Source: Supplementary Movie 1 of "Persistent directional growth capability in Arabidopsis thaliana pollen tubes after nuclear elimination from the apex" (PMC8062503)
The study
Each pollen tube contains one vegetative nucleus and two sperm cells. The authors use transgenes and mutants to ask how these are transported and what their position means for the tube.

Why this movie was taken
It compares tubes with and without callose (a cell wall polymer) deposited around the sperm cells. Pollen comes from plants hemizygous for SC-cal (a callose synthase mutant, cals3m, driven by a sperm cell-specific promoter), genetically linked to the nuclear marker RHT (H2B-tdTomato). Tubes grew out of cut wild-type pistils onto medium with SYBR Green I and were filmed by confocal microscopy. Green: SYBR Green I (DNA dye); magenta: tdTomato; overlap looks white; grey: transmitted light. Two clips are shown, labelled RHT - (without SC-cal) and RHT + (with SC-cal). The printed clock reads 0 min in the first frame (RHT -) and 30 min in the last (RHT +); whether it restarts between clips and the frame interval are not stated. Scale bar 20 µm.

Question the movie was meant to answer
Where are the nuclei in each type of tube, and how do their positions and spacing behave over time?

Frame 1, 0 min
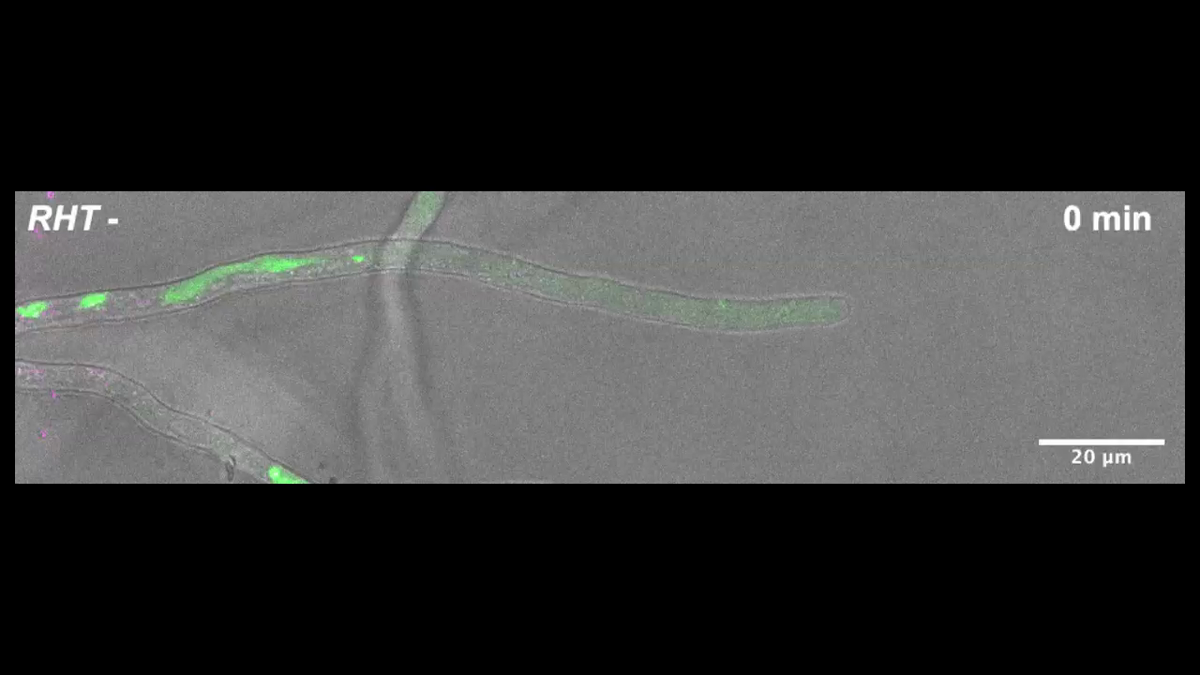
A pollen tube is one tip-growing vegetative cell that carries two immotile sperm cells inside its cytoplasm. Secretory vesicles add membrane and wall at the apex, while actin- and myosin-driven streaming supplies the tip. From other work, the vegetative nucleus and sperm cells usually travel together as a male germ unit, with the nucleus leading and one sperm cell tethered to it by a cytoplasmic projection. Nuclear-envelope proteins (WIT and WIP) help move the vegetative nucleus forward; without them the sperm cells lead (PMC7529407). The experiment asks whether a callose coat around the sperm cells disrupts this convoy, perhaps by weakening the tether or the sperm cells' contact with transport machinery.

This clip begins with the control: the main tube's nuclei stain with SYBR Green but lack clear H2B-tdTomato, consistent with no SC-cal. The convoy appears to be in its usual order. A long, drawn-out body, most likely the vegetative nucleus stretched over about 25 µm, leads two compact bodies, probably the sperm nuclei, about 10 µm apart. The small spot some 6 µm ahead may be part of the vegetative nucleus. Its front lies roughly 80 µm behind the tip, which is filled with faintly stained cytoplasm. The stretched shape suggests pulling or squeezing within the narrow tube, but one frame cannot show movement or growth.

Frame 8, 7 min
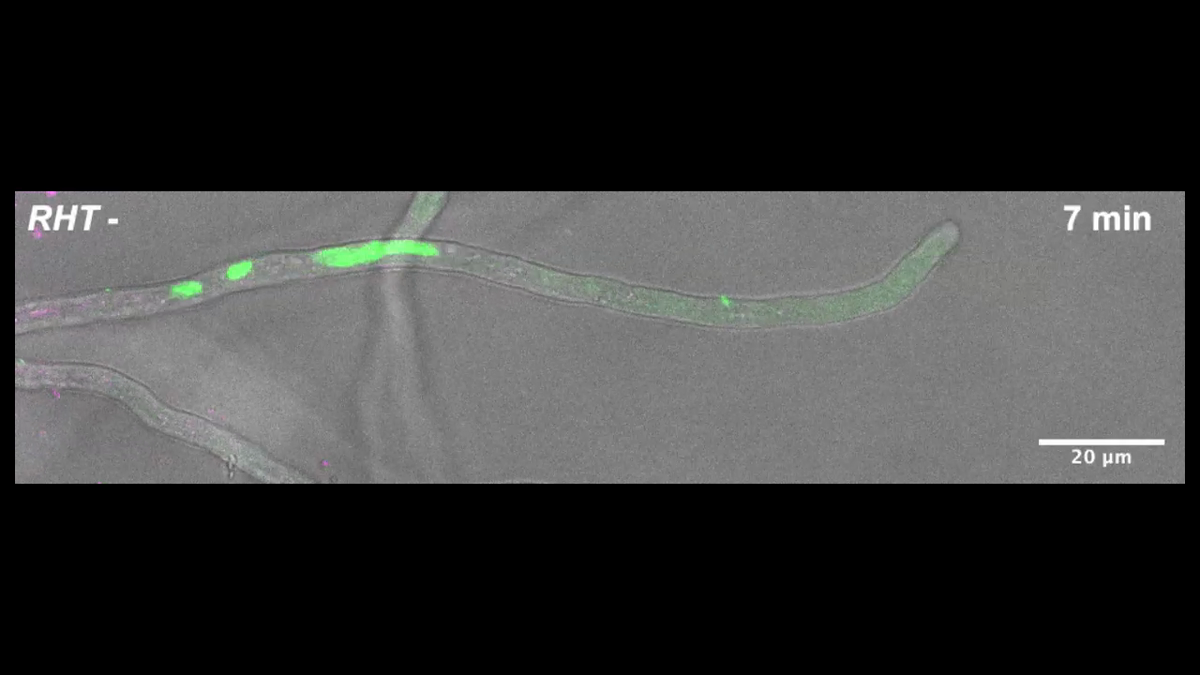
The tube keeps growing at a steady rate while its nuclear convoy moves forward and then reverses, so nuclear transport is not locked to tip extension minute by minute. The apex adds roughly 20 µm, about 3 µm per minute, and turns onto a new axis. The vegetative nucleus and sperm nuclei advance faster than the tip until 5 min, with the lead sperm nucleus covering about 35 µm. They largely pause, then the sperm nuclei slip back about 12 µm and the vegetative nucleus about 7 µm between 6 and 7 min.

The order never changes, and the sperm nuclei stay 9–10 µm apart through the reversal, which fits a physically linked male germ unit. Shared cytoplasmic streaming could also carry them together. The motion is probably a shifting balance between forward- and rearward-directed forces.

The vegetative nucleus first draws out further, to nearly 30 µm at 2 min, then compacts to about 21 µm within a minute as its rear moves up some 9 µm behind a nearly stationary front; it stays near 20 µm afterwards. The spot ahead travels with it at first and is gone by 3 min. It may have been a nuclear lobe that was drawn in, or it may have left the focal plane.

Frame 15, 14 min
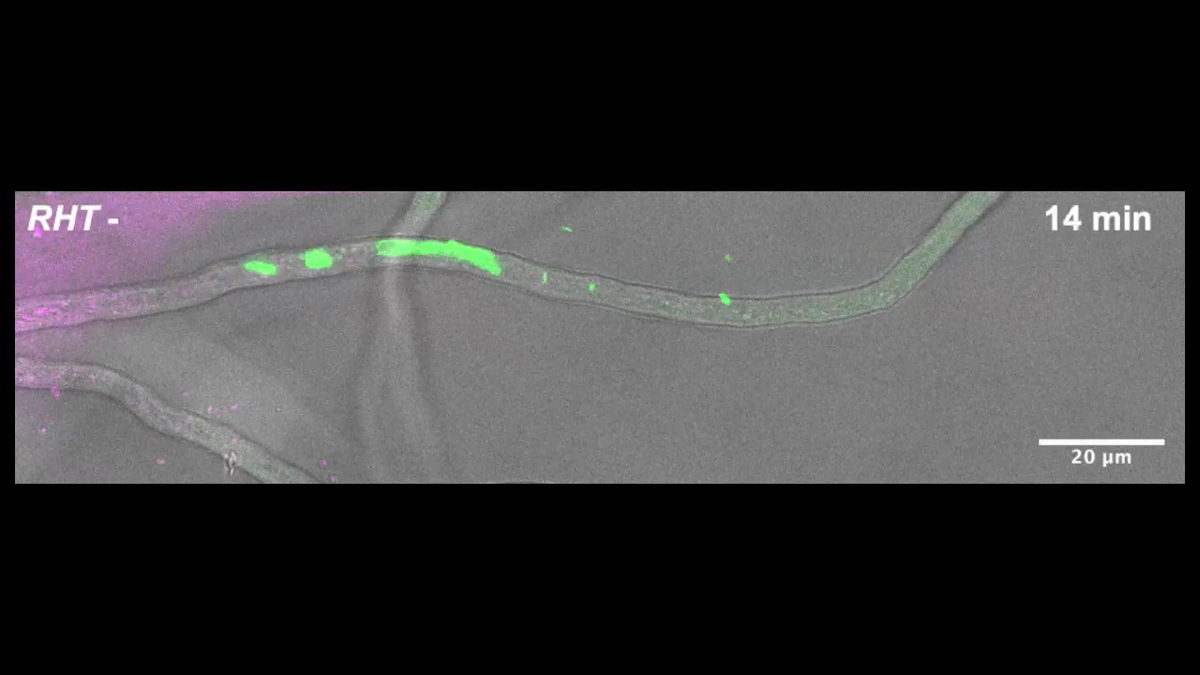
The control tube's nuclear convoy now shuttles back and forth while keeping its order, so the reversal at 7 min was part of repeated two-way transport. It surges 6–7 µm, slips back, recovers, then retreats about 11 µm between 10 and 12 min. It regains about 15 µm by 14 min, for a net advance near 12 µm. The apex keeps extending at about 3 µm per minute until it leaves view around 10–12 min.

The vegetative nucleus shortens to about 16 µm, then stretches to 22–24 µm because its rear and the sperm cells retreat farther than its front. By 13 min the nucleus has moved forward ahead of the sperm cells, which catch up at 14 min. This suggests that forward force acts mainly on the nucleus, with a slightly slack tether dragging the sperm cells, although uneven streaming could do the same. The sperm nuclei remain about 9 µm apart.

The spreading tdTomato-channel haze extends outside the tube, so it does not indicate H2B in these nuclei.

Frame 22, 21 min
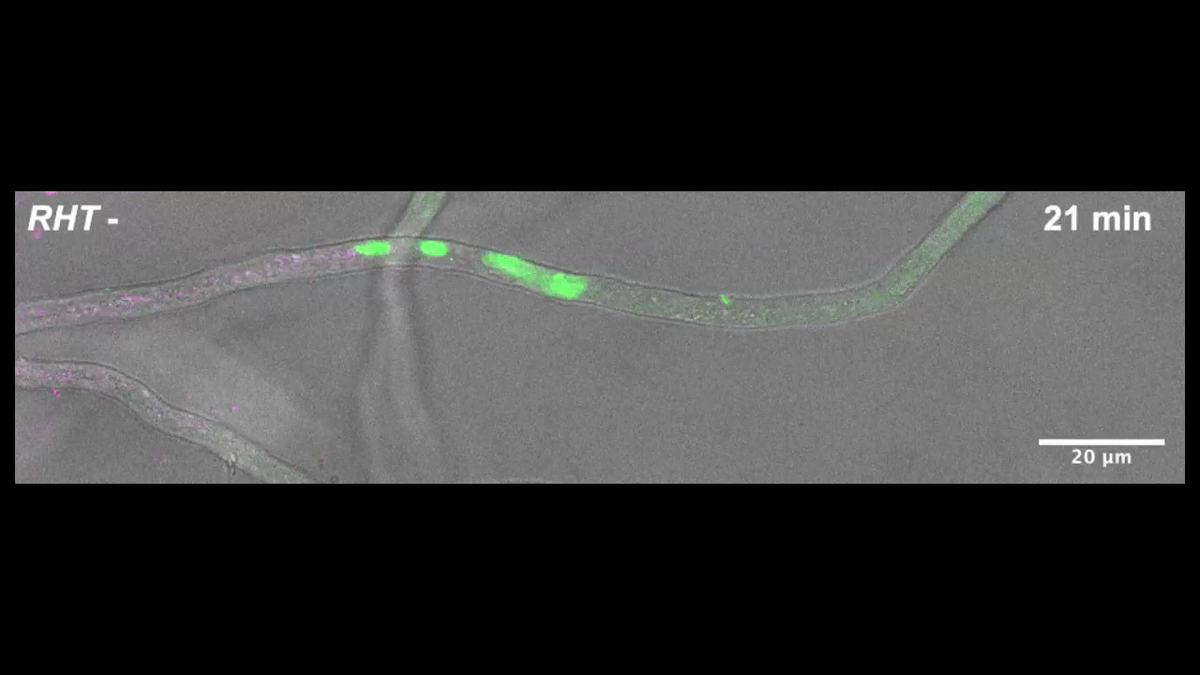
The control tube still shuttles its nuclear convoy in both directions, now ending in a strong forward run. The sperm nuclei retreat about 6 µm by 16 min, creep forward by 18 min, then advance 22–23 µm by 21 min, for a net gain near 18 µm. Their order and spacing of 9–10 µm persist, supporting a linked pair.

The vegetative nucleus again deforms: its rear retreats farther than its front, stretching it to 22–23 µm. Between 18 and 19 min its front draws back while its rear and the sperm cells move forward, compacting it to about 15 µm and narrowing the gap between them. Its front then surges about 12 µm by 20 min, when the nucleus pinches into two lobes that are still visible at 21 min.

Because the sperm cells advance before the nuclear front, my earlier idea that forward force acts mainly on the nucleus is too simple; streaming or motors probably also push the sperm cells. With the apex out of view, the distance from nuclei to tip is unknown.

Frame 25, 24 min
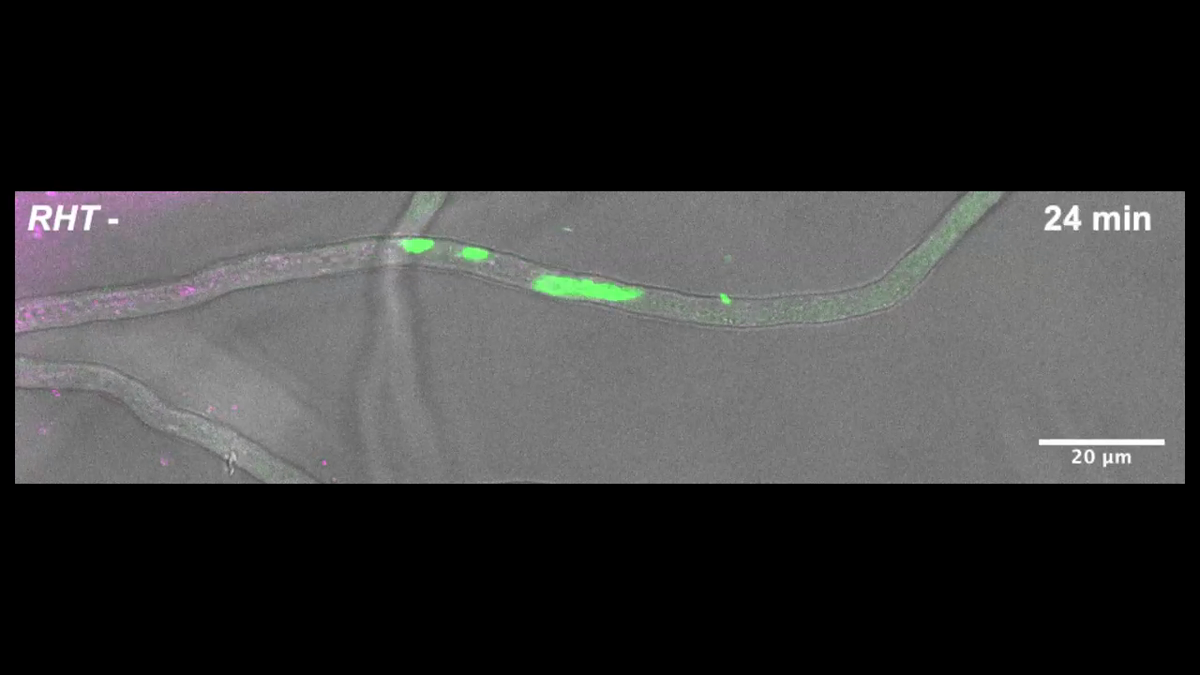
The control tube's nuclear convoy briefly pulls in two directions, then regroups and moves forward. From 21 to 22 min the sperm nuclei slip back about 4 µm while the vegetative nucleus holds its rear in place and extends its front by 2–3 µm, stretching to about 20 µm. By 23 min the sperm nuclei advance about 6 µm and the nuclear rear about 2 µm as the nuclear front draws back, compacting the nucleus to about 14 µm and closing the gap. All three then run forward, the nuclear front by about 10 µm and the sperm nuclei by 4–5 µm.

Only the nuclear front moves against the sperm cells; the nuclear rear, nearest them, holds or follows. This argues against a rigid link or one uniform stream, but fits a flexible connection to the rear of a deformable nucleus, with locally varying motor or streaming forces. The sperm nuclei stay 9–10 µm apart, so their mutual spacing is more stable than their distance from the vegetative nucleus. The two lobes at 21 min merge into one body, so they were a passing deformation.

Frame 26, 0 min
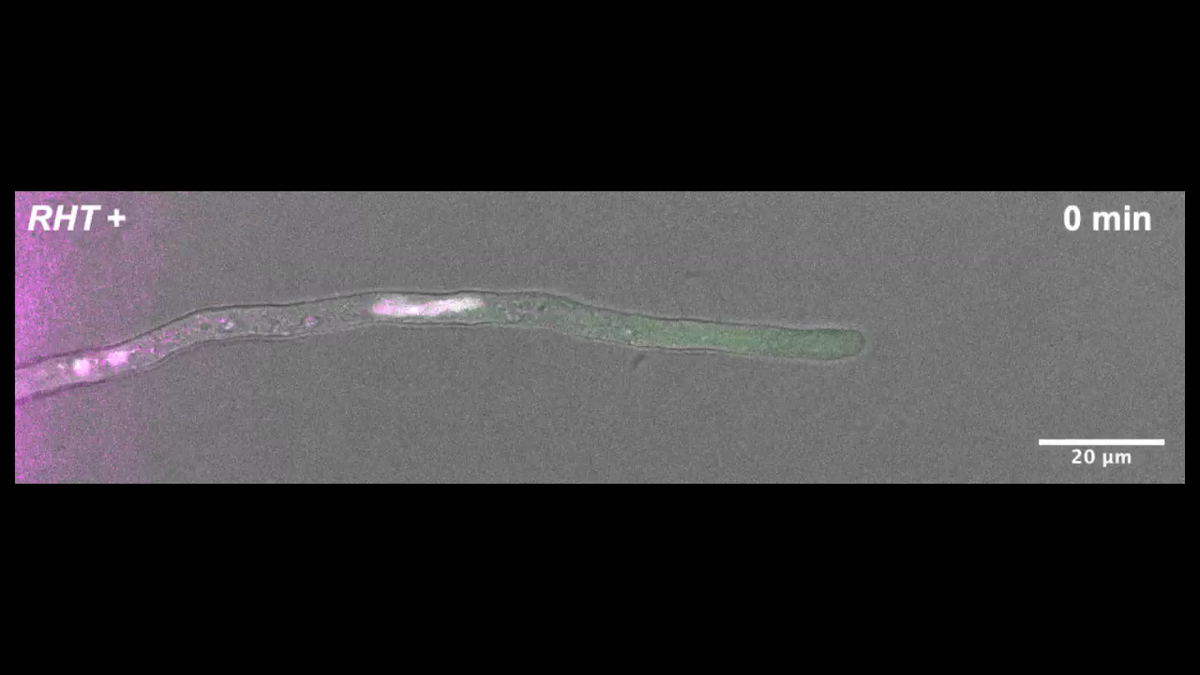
This is a different tube, inferred to carry SC-cal, and its male germ unit is already widely separated as the restarted clock reads 0 min. H2B-tdTomato overlaps SYBR Green in the elongated vegetative nucleus and in two compact bodies, most likely the sperm nuclei. The linked marker implies SC-cal, but the callose itself is not visible.

The vegetative nucleus, about 18 µm long, lies roughly 60 µm behind the tip, while the leading sperm nucleus trails its rear by about 40 µm, against less than 10 µm in the control at 24 min. The vegetative nucleus can therefore sit far forward without its sperm cells close behind. A callose coat probably weakens or blocks the cytoplasmic tether, or cuts the sperm cells off from transport machinery; a very stretched tether remains possible.

The sperm nuclei are only about 6 µm apart, so they have remained paired, perhaps within a shared coat. One frame cannot show whether they are stalled, lagging or moving back.

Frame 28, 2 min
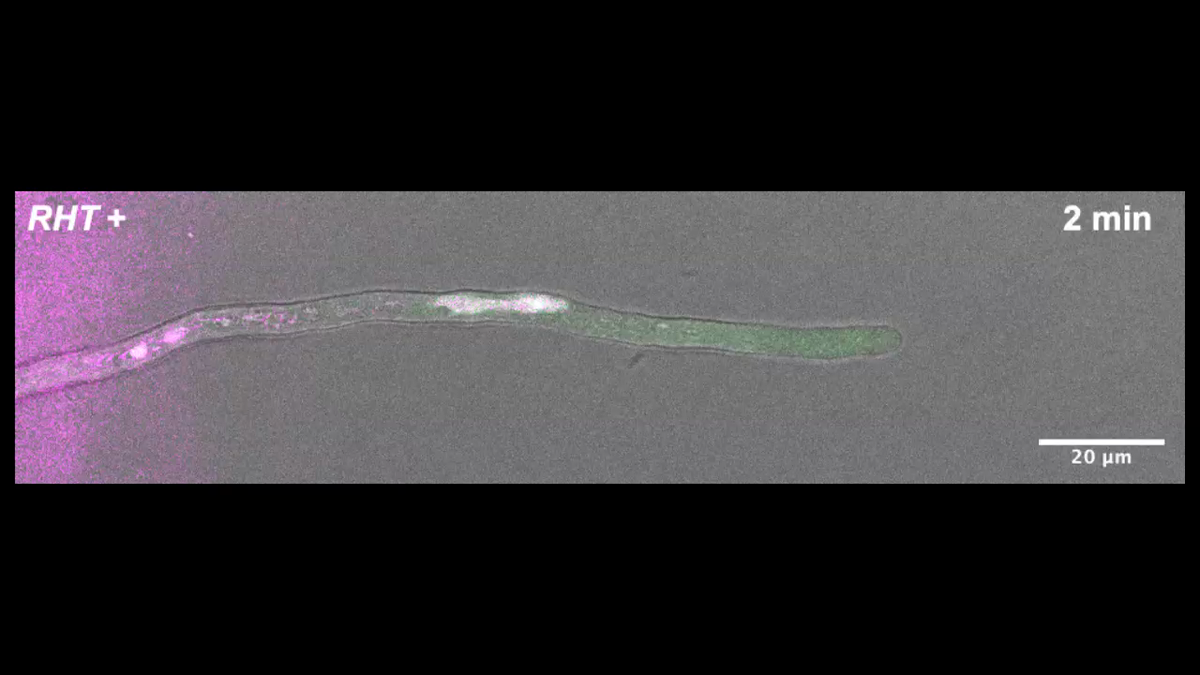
With SC-cal, the separated sperm cells are still being carried forward, so the inferred callose coat has not stalled them here. Both sperm nuclei advance about 6 µm in the first minute and 3–4 µm in the second, staying about 6 µm apart. They briefly outpace the apex, which extends at about 3 µm per minute, as in the control, so the wide gap has not visibly slowed tip growth.

The vegetative nucleus first surges about 10–11 µm, widening the gap from its rear to the leading sperm nucleus from about 40 to 45 µm. Its rear then holds while its front creeps forward, stretching it to about 21 µm with a narrow waist, and the sperm cells recover most of the lost distance.

Sperm cells moving this far behind the nucleus probably ride cytoplasmic streaming or actin-based transport, rather than close coupling to it. A long, elastic tether remains possible, and two minutes cannot show whether the gap will keep growing.

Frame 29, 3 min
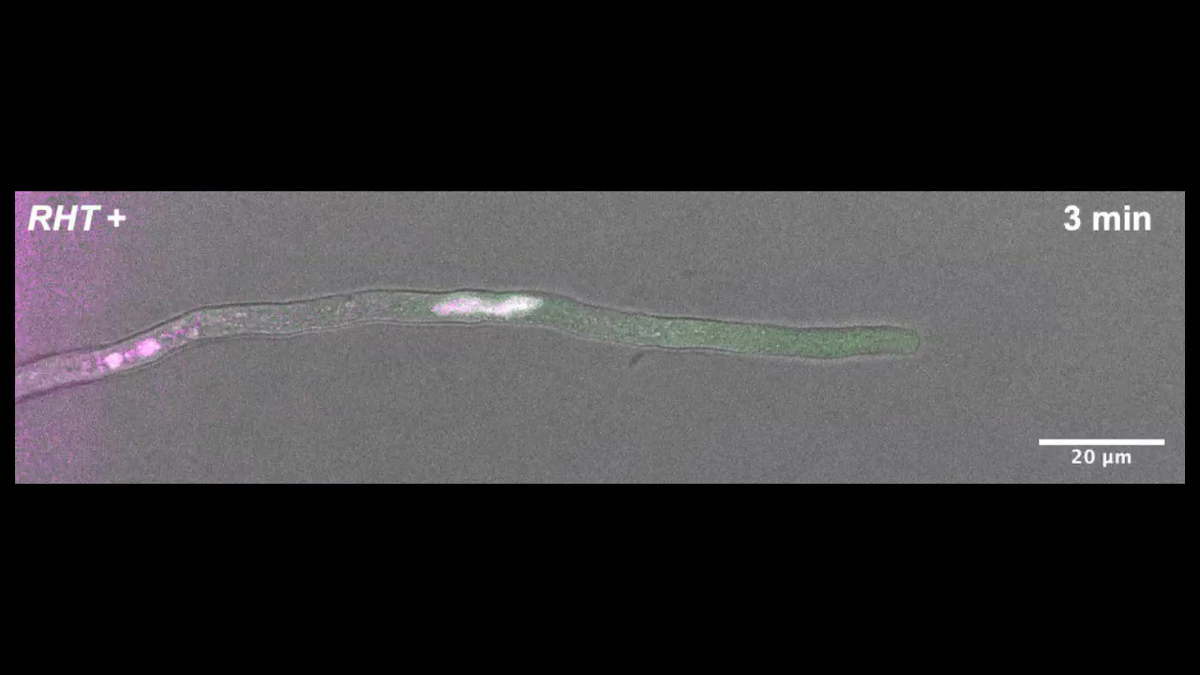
With SC-cal, the sperm cells now slip backward while the tip keeps growing, so two-way transport continues even though the male germ unit is widely separated. Both sperm nuclei retreat about 4 µm, cancelling their last advance, and stay about 6 µm apart. They are evidently still held together or moved as one cargo.

The vegetative nucleus shows no net movement at its rear, but its front draws back about 4 µm, compacting it from about 21 to 18 µm and making its waist less marked. The gap from its rear to the leading sperm nucleus therefore reopens to about 45 µm. The nuclear rear is not visibly pulled back with the sperm cells, which argues against a taut tether, though a slack or elastic one is still possible. Local rearward streaming or a brief loss of forward motor force probably moves the sperm pair.

The apex extends another 3 µm, so this setback has not visibly slowed growth.

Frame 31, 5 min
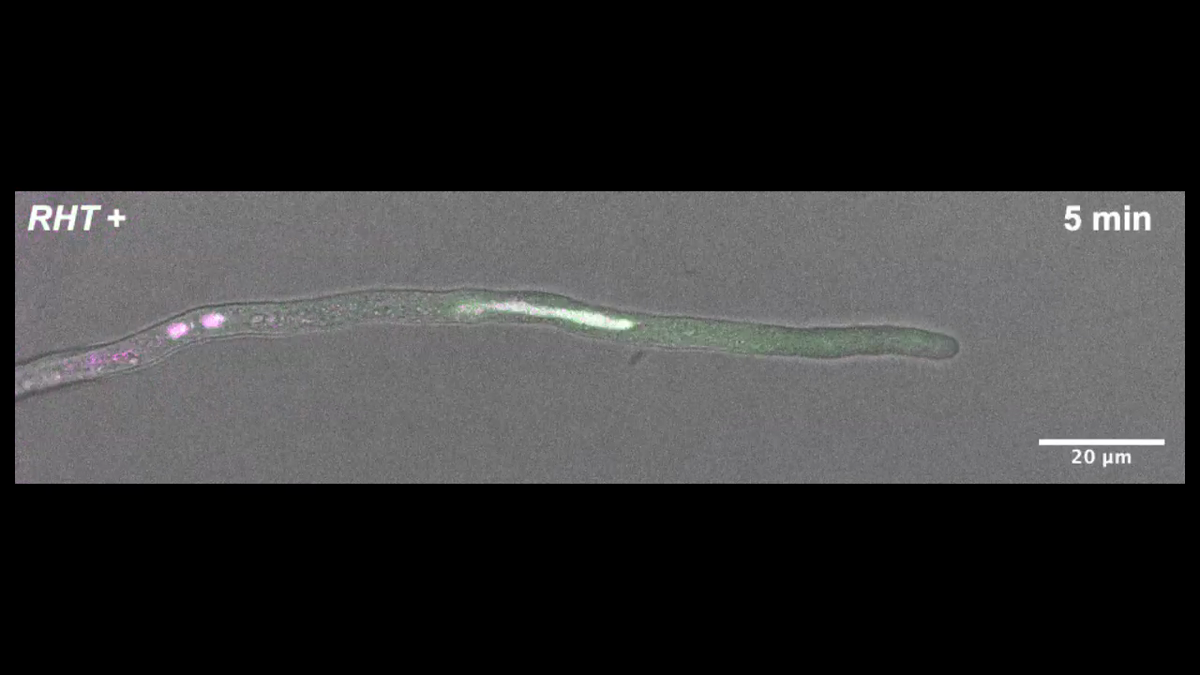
With SC-cal, the sperm cells resume forward transport while the vegetative nucleus is drawn out ahead of them, so the separated cargoes both advance but not as one unit. Both sperm nuclei move about 4 µm by 4 min and another 6 µm by 5 min, more than undoing their setback and staying about 6 µm apart.

The vegetative nucleus first shifts forward almost whole. Its rear then holds while its front gains another 7–8 µm, stretching it from about 18 to 28 µm as a thin strand with a faint tail. The nuclear front is probably being pulled while its rear meets drag. A taut tether to the sperm cells is an unlikely source of that drag, because the gap shrinks from about 46 to 39 µm as the nucleus stretches; recoil of an elastic tether remains possible.

The gap therefore fluctuates rather than steadily widening so far. The apex still adds about 3 µm per minute, and the nuclear front closes to about 52 µm from it.

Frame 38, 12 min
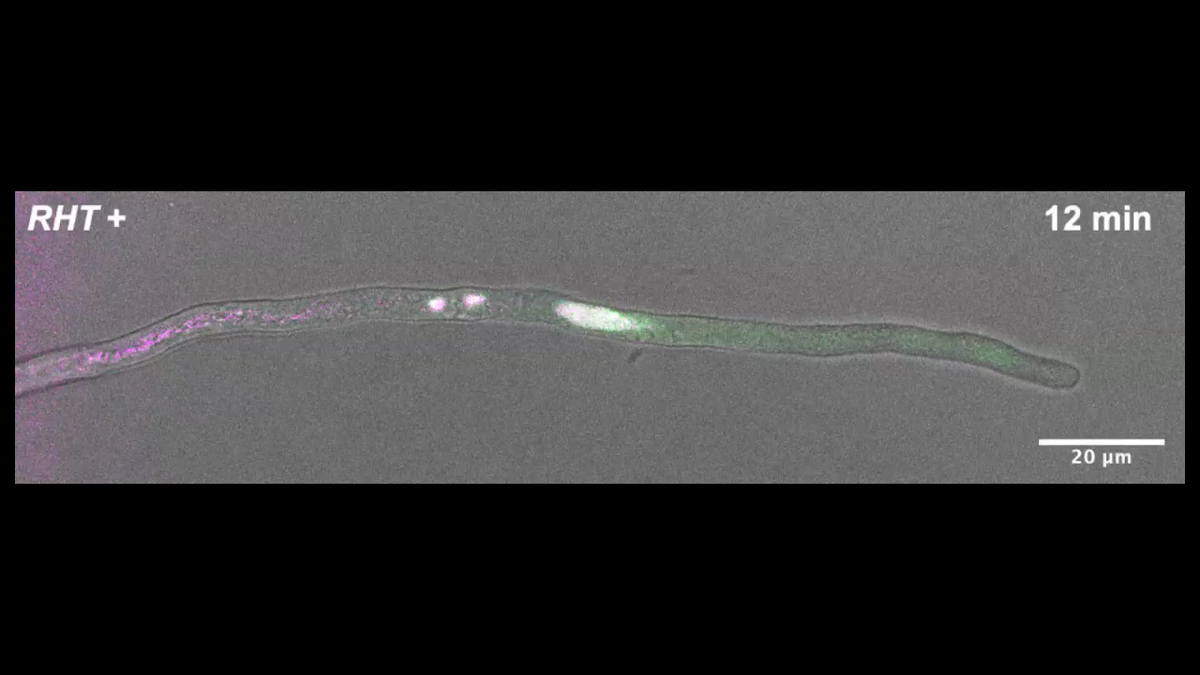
With SC-cal, the lagging sperm cells catch up with the vegetative nucleus, so their wide separation is reversible and they can still be carried strongly forward. The lead sperm nucleus advances about 14 µm from 5 to 6 min, several times faster than the tip, and gains about 42 µm overall. The pair stays about 6 µm apart. Their gap to the nuclear rear falls from 39 to about 9 µm by 9 min, then reopens to roughly 13 µm at 12 min as the sperm cells slip back.

The vegetative nucleus first relaxes, its front retreating about 6 µm by 7 min over a nearly stationary rear. Its rear later surges about 10 µm between 9 and 10 min alongside the sperm cells, compacting it to about 16 µm. Local streaming or motor activity probably carries both; recoil of an elastic tether remains possible.

Complete isolation of the sperm cells from transport is therefore unlikely, though the movie cannot tell motor-driven travel from passive drift. In other work SC-cal sperm cells usually stay near the tube base, probably from reduced motility (PMC9729840). The apex still extends about 3 µm per minute, leaving the nuclear front about 70 µm behind.

